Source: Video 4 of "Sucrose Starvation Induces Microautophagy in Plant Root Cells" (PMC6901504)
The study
The authors remove sucrose from Arabidopsis seedlings and tobacco BY-2 cells, add the papain-family protease inhibitor E-64d, and follow membranes with the dye FM4-64, in wild type and in mutants of autophagy-related (ATG) genes.

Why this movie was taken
It is a short live recording of a root cell of atg5-1, a T-DNA insertion mutant of ATG5, under sucrose starvation with E-64d. By the methods, seedlings were pre-stained with FM4-64 and the dye washed out so that at the start it marks only the tonoplast (vacuolar membrane); E-64d was used at 5 µM. Single panel, greyscale, apparently the FM4-64 signal, confocal. 20 frames, 0.2 s apart, 0.0 to 3.8 s by the printed clock, played at real speed. Scale bar 5 µm. Time since the start of treatment is not stated.

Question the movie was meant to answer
In root cells without normal ATG5, where are FM4-64-labelled structures found, and do they move over a few seconds, and how?

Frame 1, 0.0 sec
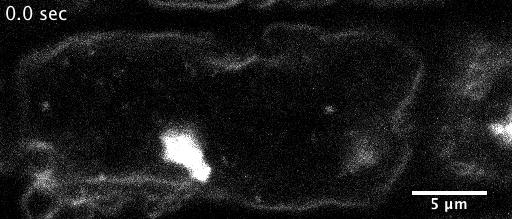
This is a root cell mostly filled by its central vacuole, whose membrane, the tonoplast, carries the FM4-64 and traces the cell's outline as a thin, folded line. The dark interior is the lumen, where acid proteases break down delivered material. In macroautophagy, ATG5, joined to ATG12, helps attach ATG8 to lipid as autophagosomes form; these then fuse with the tonoplast and release their contents. Without normal ATG5, that route should be largely blocked. Sucrose starvation raises the demand for recycling, and E-64d inhibits papain-family proteases, so delivered material should persist. Because the dye began on the tonoplast, labelled bodies in the lumen would suggest that this membrane itself was internalised, as in microautophagy. In other work such vesicles are fewer in atg5 roots but not abolished [PMC7226842].

The atg5-1 cell already holds an irregular, intensely labelled body about 4 µm long within the vacuole's outline, plus a few faint puncta and a diffuse patch. Outside the main lumen, in a pocket at one corner, labelled membrane forms rings about 1–3 µm wide, probably small vacuoles or membrane folds in the peripheral cytoplasm. The large body is probably accumulated, undegraded membrane, though its saturated signal hides internal structure. Its narrow end lies where the tonoplast borders this pocket, so one optical section cannot tell whether it floats free, is tethered, or sits in cytoplasm. Movement should help: jiggling and drifting would favour a free luminal body, directed travel cytoplasmic streaming.

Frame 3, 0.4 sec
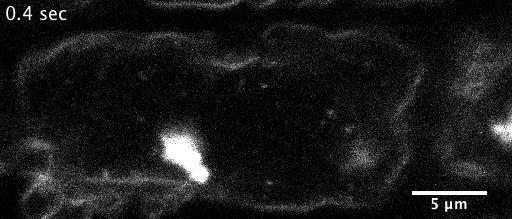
The smallest labelled bodies are mobile while the large one is almost still, which fits particles of different size in a watery vacuolar lumen. One punctum in the lumen, 4–5 µm from the end tonoplast nearer the diffuse patch, stays recognisable over 0.4 s and shifts only about 0.2 µm overall. The punctum near the opposite end is lost within 0.2 s, and others appear well inside the tonoplast outline by 0.4 s. Such brief visits are probably small bodies diffusing through a thin optical section; they are too fast to be read as formation or degradation, and the faintest may be noise. No shared direction of travel is evident, so streaming gains no support yet.

The large body keeps its shape and its narrow end stays by the tonoplast, moving by only about 0.1 µm. Its size alone would slow diffusion, so this cannot yet separate a tether from a free body. The tonoplast ripples slightly. Between the large body and the nearer cell end it carries a compact spot at 0.0 s, and at 0.4 s a spot at the same place bulges slightly into the lumen. That could be a body touching the membrane or a small fold; no invagination or pinching is resolved.

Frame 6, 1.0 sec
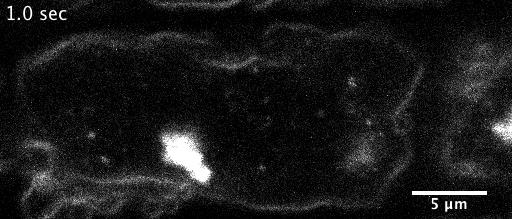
Small FM4-64-labelled bodies are moving through the vacuolar lumen of this cell, most simply by Brownian motion. Two puncta are distinct in the optical section at 0.8 s between the large body and the nearer cell end, and both are still there at 1.0 s, shifted by about 0.5–0.7 µm in different directions. That is roughly what submicrometre particles should diffuse in watery sap, and their persistence argues that they are real bodies, not noise. One of them lies just inside the stretch of tonoplast that carried a spot at 0.4 s, and by 1.0 s it is farther from that membrane. It may have come off the tonoplast, but nothing marks it at 0.6 s, so the link is uncertain. A punctum near the lower tonoplast, if it is one body throughout, wanders about 1 µm inward over 0.6 s. Others around the diffuse patch shift in different directions, so streaming remains unsupported.

These puncta lie well inside the tonoplast, with no labelled strand visible around them; a cytoplasmic strand would itself be bounded by tonoplast. A luminal position is therefore likely, and would fit internalisation of tonoplast, although entry itself is not seen. The large body stays put, as before.

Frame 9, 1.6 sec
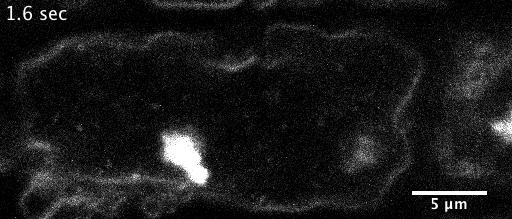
The small labelled bodies keep diffusing through the vacuole, and most leave the optical section within this interval. The pair beside the large body is lost or barely detectable by 1.2 s, and the punctum in the upper lumen near the far end fades at 1.2 s and is gone at 1.4 s. Two puncta visible in the lumen at 1.4 s are missing at 1.6 s. One of these can be followed tentatively since the start, ending only about 1.2 µm from its first position after 1.4 s, so some bodies wander locally rather than travel. The tonoplast keeps its signal, so bleaching is unlikely, and degradation would hardly be this fast.

The large body now moves a little: its narrow end swings about 0.2 µm toward the nearer cell end while its broad end hardly shifts. A small pivot argues against rigid anchoring at that tip, but a flexible tether remains possible. The two lobes may be clustered bodies.

A spot on the nearby tonoplast at 1.6 s could be a touching body or a fold; one frame cannot show budding. A small body already lay just inside this membrane at 1.4 s, about 1.2 µm along it, so a body sliding into contact is plausible.

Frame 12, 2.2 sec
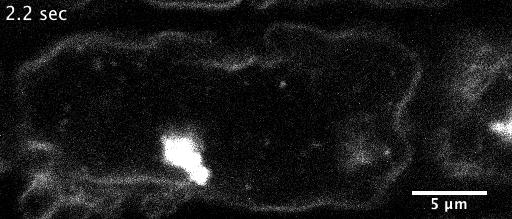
The vacuole's small labelled bodies keep entering the optical section, supporting a mobile population in the lumen. Near the indented upper tonoplast, a blurred punctum at 2.0 s is sharper by 2.2 s after shifting only about 0.3 µm, so it probably moved into focus rather than newly formed. Another in mid-lumen, faint at 1.8 s, shifts about 0.5 µm in one step and barely in the next. Such uneven steps suit Brownian motion better than streaming.

The diffuse patch shows a compact bright spot on its edge at 2.0 s. At 2.2 s that spot is gone and a punctum lies about 1 µm farther on, between the patch and the nearby tonoplast. It may be the same body leaving the patch's edge, but a separate arrival is equally possible. The patch itself stays in place and dims only slightly, so it is not clearly leaving the section; it could be clustered bodies, or membrane lying out of focus.

The tonoplast spot seen at 1.6 s is gone at 1.8 s, favouring a passing body over a lasting fold, with no budding visible. The large body hardly moves and its earlier pivot does not continue, so a loose tether and slow diffusion both remain possible.

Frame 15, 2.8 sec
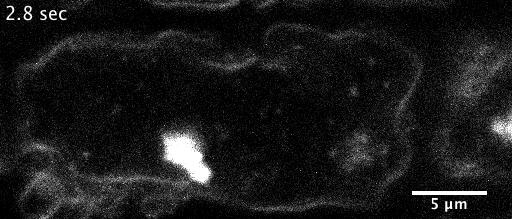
The small labelled bodies keep wandering through the vacuole, and one now appears to reverse direction, which is stronger evidence for Brownian motion than the uneven steps seen before. The punctum between the diffuse patch and the nearby tonoplast moves about 0.7 µm toward that membrane by 2.4 s and lies back near its starting point at 2.6 s, if it is one body. Streaming along a strand would not readily produce this. Another punctum, above the patch, is distinct at 2.6 s and stays within about 0.3 µm of that spot at 2.8 s.

Two bodies meet the tonoplast. The punctum by the upper indentation is probably the spot at the tip of the tonoplast fold at 2.4 s, about 1.3 µm from where it lay, and stands just off it at 2.6 s. At the lower tonoplast, near the ring-filled pocket, a punctum sits on the membrane at 2.4 s, a short rod about 1 µm long stands out from it into the lumen at 2.6 s, and at 2.8 s a separate punctum lies about 1 µm away while a spot remains at the base. This could be a tonoplast tubule releasing a body, or two loose bodies lined up by chance; one frame with the rod cannot decide.

The patch keeps its place, somewhat dimmer and broader, with puncta at its edges. The large body remains nearly still.

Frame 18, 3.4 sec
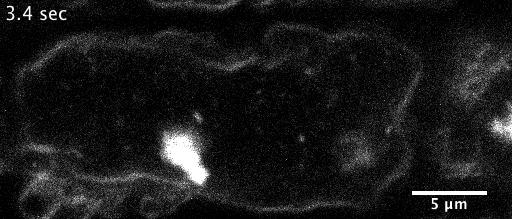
The vacuole's small labelled bodies take longer runs here, yet share no common direction, so independent diffusion through the lumen still fits best. A punctum passes the large body's broad end, shifting about 0.5 and then 0.7 µm between 3.0 and 3.4 s. It stays separate, with no sign of being shed. Another, perhaps from the diffuse patch's edge, moves about 1 µm per frame toward mid-lumen. That straighter run alone could reflect streaming or local sap flow, but Brownian motion can give similar short runs. Over the same 0.4 s, a punctum near the upper indentation heads the opposite way, while one beside the end tonoplast moves and then nearly stops.

The body near the indentation lies at the tonoplast at 3.0 s and about 1 µm away by 3.4 s, if it is the same one. It could have drifted off after touching; no neck shows budding.

The large body's narrow tip swings only about 0.2 µm at 3.4 s, consistent with slight rocking but not proof of a tether.

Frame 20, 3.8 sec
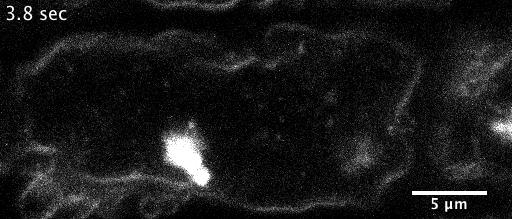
The vacuole's small labelled bodies keep wandering independently to the end of the recording. The punctum beside the large body turns and drifts about 0.7 µm by 3.8 s, to that body's fuzzy edge. It may be touching or only overlapping in depth; fusion is not shown. The punctum by the end tonoplast shifts about 0.4 µm and returns. The mid-lumen run breaks up: only blurred signal lies ahead at 3.6 s, and it barely advances by 3.8 s, giving no support to sustained streaming. Near the indentation, a punctum may enter the adjacent tonoplast lobe, but two others appearing nearby make its identity uncertain.

The large body again shifts only 0.1–0.2 µm, leaving its tether question open. Overall, this atg5-1 cell contains mobile, probably luminal membrane, consistent with some tonoplast internalisation continuing without normal ATG5. It does not show that ATG5 plays no part: in other work E-64d vesicles are fewer in atg5 roots, though not absent [PMC7226842]. Entry was not clearly seen, and without untreated or wild-type cells here, the contributions of starvation, E-64d and genotype cannot be separated.

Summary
In this sucrose-starved, E-64d-treated atg5-1 root cell, the vacuole holds FM4-64-labelled membrane that probably persists because papain-family proteases are inhibited. The tonoplast encloses the dark lumen throughout and ripples slightly; outside it, in a pocket at one corner, nearly stationary labelled rings about 1–3 µm wide are probably small vacuoles or folds. The material within the vacuole's outline behaves in three ways. Small puncta move through the optical section, many for under half a second, a few tentatively for 1.4 s. A pair is clear at 0.8–1.0 s and lost or barely detectable by 1.2 s, another comes into focus at 2.0–2.2 s, and one appears to reverse at 2.4–2.6 s. Their steps, typically 0.3–1 µm per 0.2 s, show no net direction, which suits Brownian motion in watery sap. A diffuse patch stays in place, dimming and broadening modestly around 2.4–3.4 s. The roughly 4 µm body, its narrow end by the tonoplast, rocks by only 0.1–0.3 µm. Bodies touch the tonoplast briefly, and at 2.6 s a short rod stands on it, but no formation, entry, fusion or degradation was established.

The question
The movie answers partly. FM4-64 marks the tonoplast, peripheral rings, and bodies inside the vacuole's outline, shown well at 0.0, 1.0 and 2.2 s. The small ones move rapidly and irregularly (0.8–1.0, 2.0–2.8 and 3.0–3.8 s), without common travel, so diffusion in the lumen is favoured over cytoplasmic streaming. The large body is nearly stationary (compare 0.0 and 3.8 s). A luminal position is likely for puncta but uncertain for the large body in one optical section. Internalised tonoplast here fits microautophagy continuing without normal ATG5; in other work these vesicles are reduced but not abolished in atg5 roots [PMC7226842]. This single cell cannot test that reduction or separate starvation from E-64d.

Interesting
First, the large body is probably restrained. In water, a free 4 µm particle should drift roughly 1 µm in 3.8 s, yet it shifts about 0.2 µm. In the study's matching atg7-2 recording, a slightly larger cluster out in mid-lumen drifts 1.3 µm in the same time, so size alone does not explain the stillness. A tether, membrane contact, a cytoplasmic pocket or local gelling could. Longer 3D tracking, a cytosolic marker and electron microscopy would test this.

Second, bodies may leave the tonoplast beside the ring-filled pocket. A spot bulges from it at 0.4 s and a free punctum lies just inside at 0.8–1.0 s; nearby, a punctum at 2.4 s becomes a rod about 1 µm long at 2.6 s, then a separate punctum at 2.8 s. Tonoplast tubules are reported in starved BY-2 cells [PMC7226842]. Confidence is low, since passing bodies could line up by chance. Faster z-stacks with a tonoplast protein marker would test this.

Third, the adjoining cell also contains an intensely labelled, nearly still body, and large clusters occur in the atg7-2 and Venus-VAM3 recordings too, so they are not peculiar to this cell or to atg5-1. In the Venus-VAM3 line, clusters beside internal membranes are also almost still. Counting bodies and their membrane contacts across many cells, with and without sucrose and E-64d, in wild type and atg5-1, would test what sets their number and movement.

